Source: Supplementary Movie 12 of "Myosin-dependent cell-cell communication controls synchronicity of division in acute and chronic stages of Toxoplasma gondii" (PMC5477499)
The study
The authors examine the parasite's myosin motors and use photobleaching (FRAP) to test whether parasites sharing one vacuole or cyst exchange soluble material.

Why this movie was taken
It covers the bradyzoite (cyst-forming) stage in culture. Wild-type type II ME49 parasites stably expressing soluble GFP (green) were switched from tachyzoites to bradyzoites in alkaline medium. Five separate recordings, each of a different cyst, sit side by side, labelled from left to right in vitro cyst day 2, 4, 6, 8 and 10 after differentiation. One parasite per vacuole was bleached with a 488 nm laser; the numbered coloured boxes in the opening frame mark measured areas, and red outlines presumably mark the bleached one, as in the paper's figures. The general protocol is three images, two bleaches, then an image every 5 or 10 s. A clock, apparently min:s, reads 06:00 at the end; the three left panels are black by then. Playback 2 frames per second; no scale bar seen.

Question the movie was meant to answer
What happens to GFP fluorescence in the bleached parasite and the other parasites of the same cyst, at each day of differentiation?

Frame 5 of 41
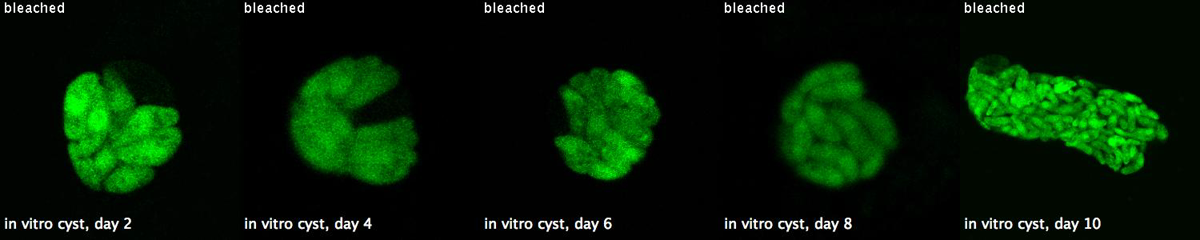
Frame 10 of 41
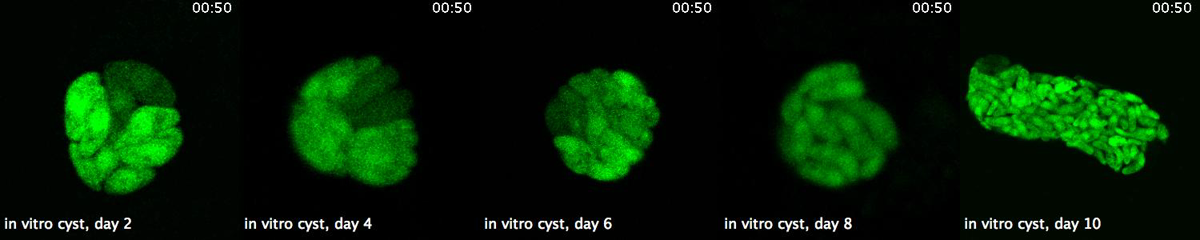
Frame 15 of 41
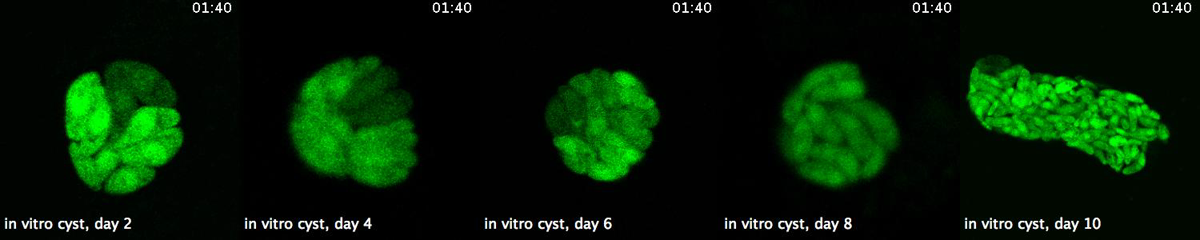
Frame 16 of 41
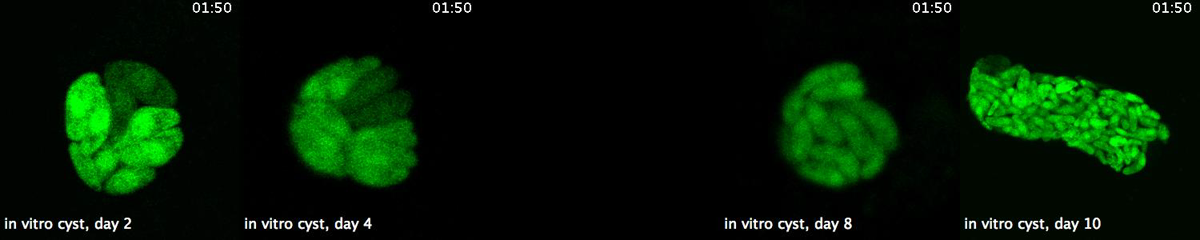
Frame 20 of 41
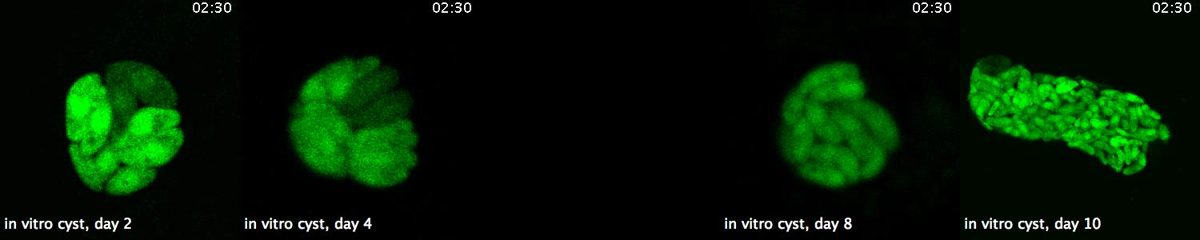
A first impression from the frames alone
As early as day 2, sharing is limited to one partner rather than the whole vacuole. Seen: in each cyst one neighbour drains as the target refills, and other touching parasites stay bright to the last view (3:10, 2:30, 1:40). According to the earlier summary, in a tachyzoite vacuole of this strain contrast largely disappears across the whole vacuole. Inference: connectivity may be lost in steps, with the wide network breaking into sister pairs early and the last pairwise links going later. The background asks only whether recovery occurs, not how large the connected unit is. Kinship of the pairs is not shown.

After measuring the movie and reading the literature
Early cyst parasites share protein in pairs
In each of three young Toxoplasma cysts (days 2, 4 and 6) a bleached parasite was refilled by one neighbour in view while the rest kept their glow, which is what the authors themselves report as parasites being 'connected two by two'.

Untested first: the movie has no lineage, no z-stack, one bleached parasite per cyst and a different cyst for each day. It cannot show that partners are sisters, nor that one vacuole passes through steps.

Tachyzoites of Toxoplasma in one vacuole stay joined at their basal ends, and soluble GFP moves between them. The first reader noted that in cysts of days 2, 4 and 6 a bleached parasite refills from a single neighbour while others stay bright.

That is what the pixels show, in 3 of 3 cysts. After drift correction each has one rising area and one main falling area. The bleached cell rises to 0.43, 0.33 and 0.29 of its starting level while the partner falls to 0.44, 0.37 and 0.38. All 8 other boxed places end at 0.89-1.08. The drained partner has its own outline.

Some measurements weaken this. Cells beside a bleached area also drop at once in cysts and mutants without exchange (0.52-0.63), and one mutant's edge ring falls further, so the partner's first drop may be bleach spill. What separates the early cysts is recovery: 0.25-0.34 of the starting level, against 0.05 or less at day 8, day 14 and in the two knockouts. A small falling patch at day 4 leaves room for a weak third partner, and the day 6 pair does not fully converge.

The contrast with tachyzoites rests on one ME49 vacuole, partly saturated, whose far parasites fall from 182 to 148 as the target rises from 23 to 113; the published curves agree.

This is the authors' own result. The text says that from day 1 to day 6 parasites are 'connected two by two' and then progressively disconnect; the Discussion repeats it and suggests the division link is actively broken. Supplementary Fig. 9 plots these same cysts with the same converging pairs.

One-partner exchange is also known in other settings: parasites lacking the actin regulator CAP exchange mainly with one other parasite, mapped by sequential bleaching and 3D electron microscopy, and after long CytD treatment 5 of 18 vacuoles recover from only some parasites. Verdict: real, correctly seen, already reported and plotted; kinship and step order remain inference.

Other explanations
1. Bleach spill or blur alone. For: controls without exchange show a similar first drop close to the bleached area (0.52-0.63), and a MyoJ-KO edge ring ends at 0.46. Against: bleached cells recover by 0.25-0.34 of their starting level in the three early cysts, against 0.05 or less at day 8, day 14 and in KOs, with a falling area as large as a parasite. About 0.03 as the whole explanation.
2. Further partners out of plane or weakly joined. For: single plane; 96 px falling patch at day 4. Against: 8 of 8 other boxed places stay up. About 0.2 for at least one cyst.
3. Two daughters not yet separated. For: adjacent cells in dividing cysts. Against: separate outlines. About 0.15; merges with a sister link.
4. Pairs are remade at each division rather than being remains of a decaying network. For: the authors suggest the link made at the end of division is actively broken. Nothing in the movie decides. About 0.5 against the stepwise wording.
5. ME49 shares only in pairs at all stages. Against: the Movie 10 vacuole and Supplementary Fig. 7d. One vacuole, 29% of pre-bleach pixels saturated. About 0.05. Not all untreated ME49 vacuoles are connected: about 76% in Fig. 9d, non-activated macrophages.

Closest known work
Nearest: PMC5477499 (source paper, opened): same cysts, same finding, plotted and worded. Left as new: nothing in the observation; only lineage and step order, both untested.
PMC6785269 (opened at passages): CAP-deleted parasites exchange reporter 'predominantly by just one other parasite', with sequential bleaching and 3D electron microscopy. Same: wide sharing reduced to pairs. Differs: a mutant; no bradyzoite result found in the passages.
PMC5375643 (opened at passages): actin-dependent exchange by FRAP; no bradyzoite passage returned.
PMC6372287 (opened at passages): FRM3 needed for cell-cell communication; no bradyzoite passage returned.

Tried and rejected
Spill alone: rejected as the whole cause, but it does explain much of the first drop, so that drop is no longer used as evidence. Extra partner at day 2 (348 px): rejected as drift; it vanished after registration. Extra partner at day 4 (96 px): neither confirmed nor excluded. Matched starting brightness as a mark of pairs: rejected; at day 6 unconnected #5 (194) is near #2 (183), and at day 4 the pair differs, 206 and 156. Saturation: negligible in cysts, 29% in the ME49 tachyzoite vacuole. Literature searches surfaced no later map of links in early cysts.

